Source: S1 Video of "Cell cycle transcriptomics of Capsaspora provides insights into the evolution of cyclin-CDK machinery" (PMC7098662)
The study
The authors set up a way to synchronise cultures of Capsaspora owczarzaki, a single-celled amoeba closely related to animals, and follow DNA content, cell morphology and gene expression through its cell cycle. The proliferating form is an amoeba with filopodia that grows attached to the culture surface.

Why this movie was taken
It is part of the basic description of the cell cycle in this species. Adherent cells were held in hydroxyurea (which blocks the cell cycle in S phase), washed and released into fresh medium, then filmed live on an inverted microscope (40x air objective). The view is a single greyscale panel that appears to be transmitted light; no fluorescent marker is mentioned for it. Frames are 1 min apart, with a printed clock from 00:00 to 00:21 (hours:minutes); the time after release at which the clip starts is not given. Scale bar 5 µm.

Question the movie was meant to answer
Do cells divide during the clip, and if so, how do their shape, surface projections and contact with the surface behave, how long does it take, and how do the daughters compare in size?

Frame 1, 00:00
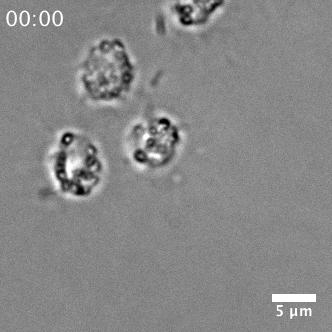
Capsaspora amoebae in the filopodial stage live on long, thin actin-based filopodia that radiate from a small cell body; three-dimensional imaging of labelled cells shows the body held up off the substrate by them [PMC6001378]. To divide, such a cell must copy its DNA, segregate the chromosomes on a spindle and split its cytoplasm, all while dealing with its projections and attachments. Hydroxyurea starves ribonucleotide reductase, so nucleotides run short and cells pile up in S phase; washing it out lets them finish replication and approach mitosis roughly together. The clip tests whether they then divide, and whether they round up, retract filopodia or let go of the surface as many animal cells do.

At the start, three whole cells and part of a fourth sit apart from one another, each a compact, round to oval body about 5–7 µm across. None has a cleavage furrow, so cytokinesis has not visibly begun. Refractile granules and vesicles, probably including lipid droplets and food vacuoles, crowd the periphery around clearer areas, but I cannot identify a nucleus or chromosomes. Short dark rods lie beside the cells and are probably segments of filopodia that happen to be in focus, so the projections are not fully retracted, although most of their length is not resolved. The cells could be in late S, G2 or early mitosis, and one frame cannot say which.

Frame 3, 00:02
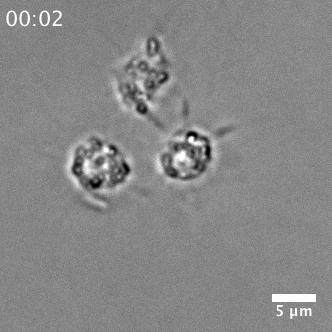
The amoebae are still remodelling and moving, with no cleavage furrow in any of them, so division has not visibly begun. The upper cell changes most: it goes from a smooth oval to an angular, low-contrast body with granules at its corners, probably by actomyosin pulling unevenly on attached and free parts of its cortex, although tilting or a change of height could also contribute. Its two neighbours stay compact, and the left one becomes broader and less elongated. Granules rearrange within a minute in all three, from cytoplasmic movement or whole-cell turning.

Thin projections now show more clearly beside the bodies, including one running from the upper cell toward its right neighbour, so all three cells carry filopodia at this stage. All three shift several micrometres the same way, which may be partly drift, but their spacing also changes and the fourth cell leaves the field, so the cells probably move themselves or are weakly anchored.

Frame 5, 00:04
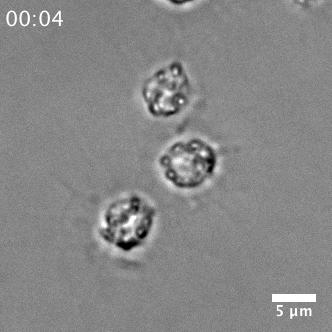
The amoebae keep changing shape reversibly, and none has begun to divide. The upper cell pulls back from its angular form into a compact pear shape. The left cell stretches and bends within a minute, then is compact again by 00:04. Because its indentation disappears instead of deepening, it was not a cleavage furrow; shifting cortical tension and uneven adhesion are more likely, although a tilting body could look similar.

The left cell shifts about 7 µm in two minutes, while the middle cell, formerly its right neighbour, hardly moves. Shared drift therefore cannot explain all the displacement. The left cell either crawls or is loosely held and carried by fluid, and its lack of a steady leading edge leaves both open.

The middle cell stays round, with granules now ringing a broader clear centre. That zone could hold the nucleus or a spindle, but a focus change could also reveal it. Filopodium-like segments persist beside the bodies, so roundness here does not mean complete retraction.

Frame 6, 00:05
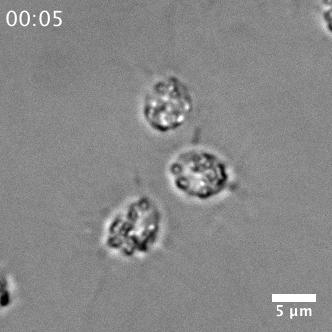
The amoebae have still not entered cytokinesis: no furrow forms, and each cell keeps reshaping within a minute. The upper cell loses its pointed end and becomes a smoother oval, so that point was transient, while the left cell becomes more angular, with its granules gathered along one side. Uneven cortical tension and adhesion probably drive this, though tilting would look similar.

The middle cell becomes slightly more oval, too little to call anaphase elongation. Two ring-like vesicles stay side by side at its left edge, so it has not turned over, yet granules now crowd its formerly clear centre. That weakens the idea of a fixed spindle or nuclear zone there, although focus may contribute.

The short rod above this cell keeps nearly the same distance from it as the cell shifts almost 2 µm, so it is probably the cell's own filopodium, only partly in focus. All three cells shift in a broadly similar direction by different amounts, and other cells appear at the field edges, consistent with loose attachment.

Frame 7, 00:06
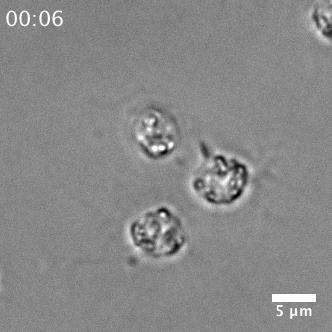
The amoebae remain in active interphase-like or early mitotic remodelling, with no furrow yet. The left cell rounds from its angular form to about 6 µm across and its granules spread out again. Because it has rounded and lost that shape before, this could be relaxation of cortical tension or tilting rather than mitotic rounding.

The middle cell's granules form an arc around a clear area that reaches its faint upper-left margin. The notch among them is one-sided, so uneven organelle packing explains it better than a contractile ring. The rod above this cell now nearly meets its edge and has swung with it, strengthening the view that it is the cell's own projection; faint filaments also fan from its other side. Rounded bodies thus still carry filopodia.

The upper cell moves about 3.5 µm toward the left cell, while the other two shift about 2.6 µm in a different direction. Uniform drift cannot produce this, so the cells crawl, are pulled by filopodia, or are loosely held. The upper cell's fading margin suggests that it changed height.

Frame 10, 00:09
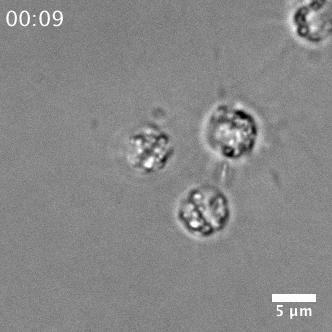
The upper and lower amoebae are rounding up in a way that lasts, though neither has begun cytokinesis. The upper cell, 6–7 µm long at the start, holds a smooth round body a little over 5 µm across from 00:07 to 00:09, with its edge faded. The left cell, now the lowest of the three, goes from a broad oval at 00:07 to a nearly circular body about 5.7 µm across by 00:09. Fewer projections are resolved around both than in the first five minutes, and the upper one keeps mainly a fringe of short spikes along one side at 00:08. Higher cortical tension with shortening filopodia would fit mitotic rounding, but a change of height could blur filopodia too. The middle cell is equally round yet keeps a crisp edge and clearer projections, so roundness alone is not diagnostic.

The lower cell's granules lie in two groups either side of a clear band. A nucleus or spindle zone excluding organelles might produce that, but so might chance packing or turning; its smooth outline shows no furrow.

The middle cell's rod shortens into a small conical tip and is then lost as this cell and the lower one each move about 3.7 µm within a minute, keeping their distance, so retraction or a focus change is possible. A thin strand then appears between these two. It is probably a filopodium, not a cytokinetic bridge, because they were separate from the start. The upper cell barely moves in that minute, supporting loose, individual anchorage.

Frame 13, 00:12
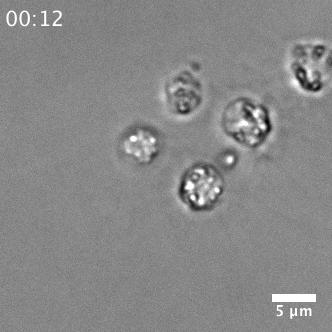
The upper amoeba has divided. At 00:10 it was one nearly round cell, about 5.5 µm across, its edge faded and few projections left around it. By 00:11 two cells of about 4.2–4.6 µm lie in its place with centres about 3.6 µm apart, closer than their own width, so they are still joined or overlap in height. By 00:12 their centres are nearly 8 µm apart. Two spheres that size hold roughly the mother's volume, which favours near-equal cytokinesis over the arrival of a neighbour, and none was close by.

Furrowing, probably by an actomyosin ring, fell between frames, so cytokinesis took no more than about two minutes after at least three of sustained rounding. The left daughter has a bright core and dark rim at 00:11 and 00:12 while her sister does not, so she probably sits higher, partly lifted. No bridge is resolved. Almost no filopodia show around the pair at 00:11, although a faint strand ran from the mother toward the lower cell at 00:10, so some may persist to the end.

The lower cell, my earlier candidate, stays whole and round; its bright surround weakens and its clear band disappears by 00:12, much as the upper cell's edge faded before it split. The middle cell's surround does not weaken. A rod that touches neither cell at 00:10 projects from the middle cell at 00:11, so the strand between these two at 00:09 was probably the middle cell's filopodium, seen out of focus.

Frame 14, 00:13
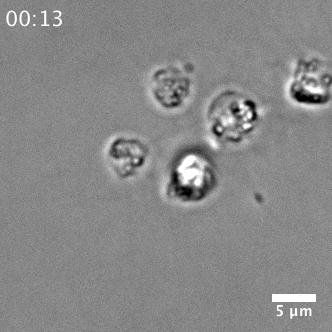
The two daughters are now separate cells still moving apart: their centres go from about 7.7 to 9.3 µm. They remain similar in size, each roughly 4–5 µm across, which further supports near-equal division. All the nearby cells also shift about 1–2 µm toward the same side, so drift may carry the group, while the extra separation comes from crawling, filopodial pulling or loose anchorage. The left daughter's bright core gives way to dark-edged granules and a slightly indented outline, as expected if she settled back to her sister's height within about two minutes; that notch is not evidence of another division. A small body stays beside the upper daughter as she moves, possibly part of a filopodium in focus.

The lower cell now changes abruptly. It enlarges from about 5.5 to 6.2 µm across and becomes unequal, with a bright blurred core at one end and a dark granular patch at the other. Part of it has therefore probably lifted well off the plane of its neighbours; it may be only tilting, or it may be dividing with one half above the other, but no furrow is resolved.

The middle cell stays whole, about 5.5–6 µm across, with granules packed to one side of a persistent clear region. That could hold a nucleus, spindle or large vacuole, but I see no furrow. The bright spot between these two cells also moves, so it could be a particle or a projection.

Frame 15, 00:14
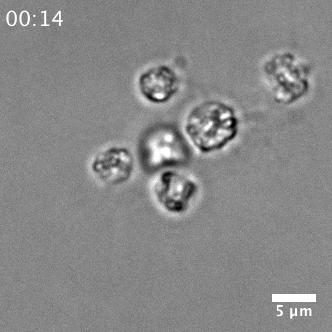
The lower amoeba now appears to have divided as well. The single unequal body of about 6 µm at 00:13 is replaced by two closely apposed bodies, their centres roughly 5 µm apart. One is sharp and granular, about 4.6 µm across; the other is blurred and bright, so it probably sits higher. The bright and dark ends seen at 00:13 were therefore probably daughters already forming, one partly above the other, though a lifted or tilted mother could look similar. A cell settling from out of focus remains possible. The blurred daughter looks larger, but defocus prevents a fair size comparison. Furrowing again fell within a minute or two, probably along a tilted axis, which attachment through flexible filopodia would permit. As in the first division, one daughter is out of the plane of the other just after splitting, so partial lifting may be usual at this step.

The first pair moves on to about 10.6 µm apart. Both daughters are round and similar, about 4.2–4.5 µm, and the left one loses its notch, confirming that it was not a furrow. The middle cell stays whole, its clear region now filled with granules, which weakens the idea of a fixed nucleus or spindle there. A faint strand beside it may be a filopodium.

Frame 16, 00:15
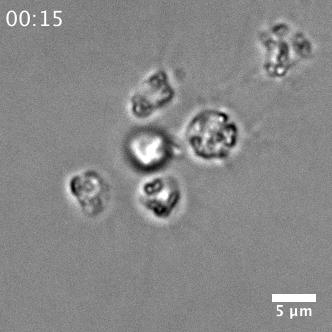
The first two daughters have lost their roundness about four minutes after division, as expected if cortical tension falls and attachment to the surface resumes, although tilting could contribute. The upper daughter becomes an angular body about 6 by 3.5 µm, with granules at both ends of a clear middle. It has just divided and shows no paired furrow, so this is probably reshaping rather than a second division. Its sister becomes irregular too, and their centres part to about 13 µm.

The presumed second pair now has a narrow gap, with centres about 5.5 µm apart. The defocused member loses its flattened contact side and rounds up, consistent with completed separation, but its greater height still prevents a fair size comparison. A short spur points from it toward the middle cell, possibly a filopodium.

The middle cell stays whole. The far upper-right cell becomes lobed, with a granular part about 2 µm across set aside; this could be a protrusion or tilt, and is too small to suggest equal division. It moves opposite to most neighbours, so drift alone cannot explain the motion.

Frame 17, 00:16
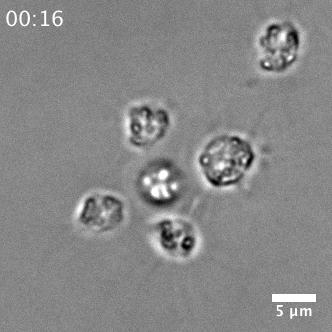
The daughters' shape changes prove reversible. The upper daughter goes from angular back to a compact body about 4.5 µm across, and her sister becomes blockier and more evenly rounded. My 00:15 reading of lasting spreading after division was therefore premature; fluctuating cortical tension or tilting on weak attachments fits better. The upper daughter's one-sided notch between granule groups resembles earlier transient indentations, not a furrow. These sisters come closer, from about 13 to 11 µm, so separation after division is not steady.

The presumed second pair continues to part, from about 5.5 to 6.5 µm between centres. Its higher member now shows discrete bright spots, probably refractile granules nearer focus, supporting a granular cell at another height. A faint strand between this pair and the middle cell may be a filopodium.

The middle cell, about 6 µm across, is round but unfurrowed. The far upper-right cell regains a compact oval, so its lobe was not a division. It barely moves while the others shift 2.5–5 µm together, suggesting firmer anchorage.

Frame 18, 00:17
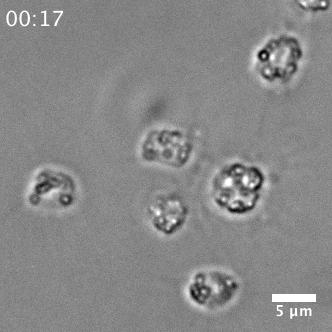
The presumed second pair now looks more like true sisters. The higher member settles into the plane of its neighbours as a granular cell about 4.5 µm across, while the lower one is an oval of about 5.4 by 4.4 µm. With the defocus gone, they appear roughly similar in size, so the larger look I noted at 00:14 was probably optical. Their centres part from about 6.5 to 10 µm within the minute.

The first sisters also separate again, to about 14 µm. The left one moves roughly 6 µm against the direction of most neighbours, if I have followed it correctly, so crawling, filopodial pulling or local flow must add to drift. It becomes arched while its sister elongates, probably through renewed uneven adhesion and cortical tension.

The middle cell, about 5.7 µm across, becomes lobed, with a notch setting off a granular bulge about 2 µm wide. That is too small for equal cytokinesis and may be organelle packing or a bleb, but an early oblique furrow remains possible.

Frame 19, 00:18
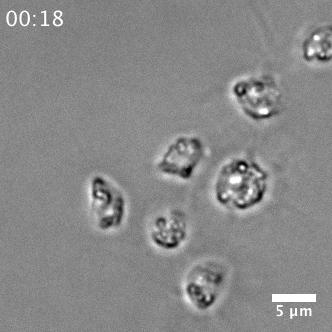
The daughters are not dispersing steadily: both presumed sister pairs come back together, the first from about 14 to 10 µm between centres and the second from about 10 to 7.5 µm. The left daughter travels about 6.5 µm toward its sister and the upper-right cell about 5 µm toward the group, while the middle cell shifts by less than 1 µm. These converging paths rule out shared drift alone. Filopodial pulling on weakly held cells could produce them, as could local flow, and a faint long filament above the upper-right cell is probably a filopodium.

The left daughter is now a narrow half-moon about 6 by 3.5 µm and her sister is diamond-shaped, so cortical tension and adhesion, or tilt, still fluctuate seven minutes after division. The second pair stays compact; the lower member's long axis turns by a large angle.

The middle cell loses its lobe and is round again, about 5.7 µm across, so the notch at 00:17 was not an early furrow.

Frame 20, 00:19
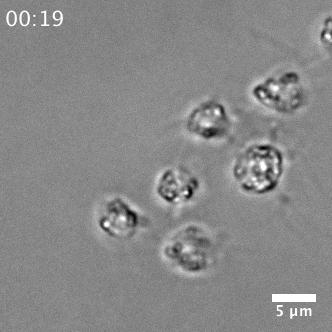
The daughters are still reshaping and moving independently, and no new division is visible. The first sisters part again, from about 10 to 15 µm between centres: the upper one travels about 5 µm while the left one moves about 2 µm in a different direction. The second pair also shifts by 4–5 µm but stays about 7.5 µm apart, whereas the middle cell moves about 2.6 µm. Weak, individual anchorage with filopodial pulling or local flow still fits. A tiny body keeps its place beside the upper daughter as she moves, so it is probably attached, perhaps as part of a filopodium.

Both first daughters become compact again, about 4.5 µm across, so the diamond and half-moon were reversible changes of tension or tilt. The higher member of the second pair shows a clear wedge between two granule groups; having apparently just divided, it is probably showing organelle packing rather than a furrow. The middle cell remains round and whole, with faint rods beside it that may be filopodia. The upper-right cell becomes lobed again, as it did reversibly before.

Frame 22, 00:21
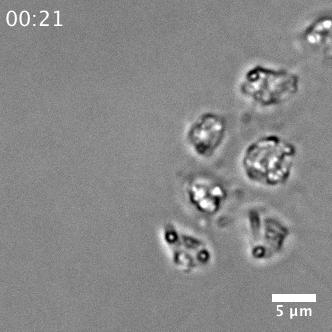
The lower daughter of each pair now takes on an angular, pale form with sparse granules, and no new division follows. By 00:20 the left first-pair daughter is four-cornered, and by 00:21 ring-like vesicles or droplets about 1.5 µm across sit at its corners. The lower member of the second pair becomes wedge-shaped, a clear strip separating a dark rod from its granular part. Both may be flattening and pulling on new attachments, but the first mother looked similar at 00:02, so this form is neither specific to daughters nor necessarily lasting. The strip is probably organelle packing or a fold, as a second division so soon is unlikely.

The left daughter moves about 6 µm in the first minute while the middle cell shifts about 0.5 µm, again implying individual anchorage. The sisters end about 13 and 8 µm apart. The middle cell, bulging at one edge, never visibly divides. The clip thus shows two probable, near-equal divisions with fast, unresolved furrowing, and incomplete synchrony within these 21 minutes.

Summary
Capsaspora amoebae live on thin filopodia, which in labelled cells hold the body up off the substrate [PMC6001378]; an actomyosin cortex probably sets the shape of the small, granule-packed body. To multiply, they must replicate DNA, segregate chromosomes and split the cytoplasm; only the splitting can be judged here. From 00:00 to 00:05 all three whole cells carry projections, reshape within minutes and shift by different amounts, suggesting weak, individual anchorage. From about 00:07 the upper cell, and from about 00:09 the lower one, hold a round body; the upper cell's edge contrast fades, then the lower cell's, and fewer projections are resolved around both. The upper cell, about 5.5 µm at 00:10, is replaced at 00:11 by two cells of about 4.2–4.6 µm, still touching, whose centres are almost 8 µm apart by 00:12. The lower cell becomes a larger, unequal, partly defocused body at 00:13 and two apposed bodies at 00:14, one out of focus until 00:17. The daughters then reshape reversibly and move apart and together. The middle cell stays about 5.7 µm, keeps its projections and never visibly divides.

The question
Two cells probably divide: one at 00:10–00:11, clearly, and another at 00:13–00:14, less certainly because of defocus. Both mothers stay round for about three to four minutes first, but the middle cell is often round too, so roundness alone does not mark mitosis. Projections become sparse around both mothers and nearly vanish around the first pair at 00:11, while they persist around the middle cell; this favours filopodial shortening, though a change of focus could add to it, and a strand at 00:10 hints that some remain. Contact appears to loosen: one daughter of each division lies out of the plane of her sister, back within about two minutes in the first and three in the second. That fits partial lifting; complete detachment is not shown. Cytokinesis takes no more than about two minutes, with most furrowing between frames, and rounding to separation roughly five; mitosis itself cannot be timed. The first daughters are near-equal (00:11–00:14) and the second pair roughly similar (00:17), together about the mother's volume in each case.

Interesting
1. Both divisions may be tilted out of the surface plane: one daughter is defocused at 00:11–00:12 in the first and at 00:14–00:16 in the second. Support on flexible, shortened filopodia may leave the spindle without a fixed orientation. Confidence is moderate, lower for the second, since a settling cell could look similar. Test with fast 3D imaging of tubulin and membrane markers, on surfaces of differing adhesiveness.

2. Cells switch repeatedly between compact and angular, pale forms, before division (00:02) and after it (00:15, 00:18, 00:21), but neither mother does so in the minutes just before splitting. Cortical tension and adhesion may fluctuate through the cycle and settle into steady rounding at mitosis. Wild-type Capsaspora can elongate and contract, more often when Hippo kinases are lost [PMC10959527]. I am confident of the outline changes, less so of the cause, because tilting could contribute. Test with F-actin and myosin imaging, interference reflection microscopy and myosin inhibition.

3. Sisters part and reapproach (about 14 to 10 µm, 00:17–00:18), while the middle cell hardly moves. Filopodia might pull cells together, though local flow could too; confidence in pulling is low. Test with tracer beads, labelled filopodia and faster filming without flow.

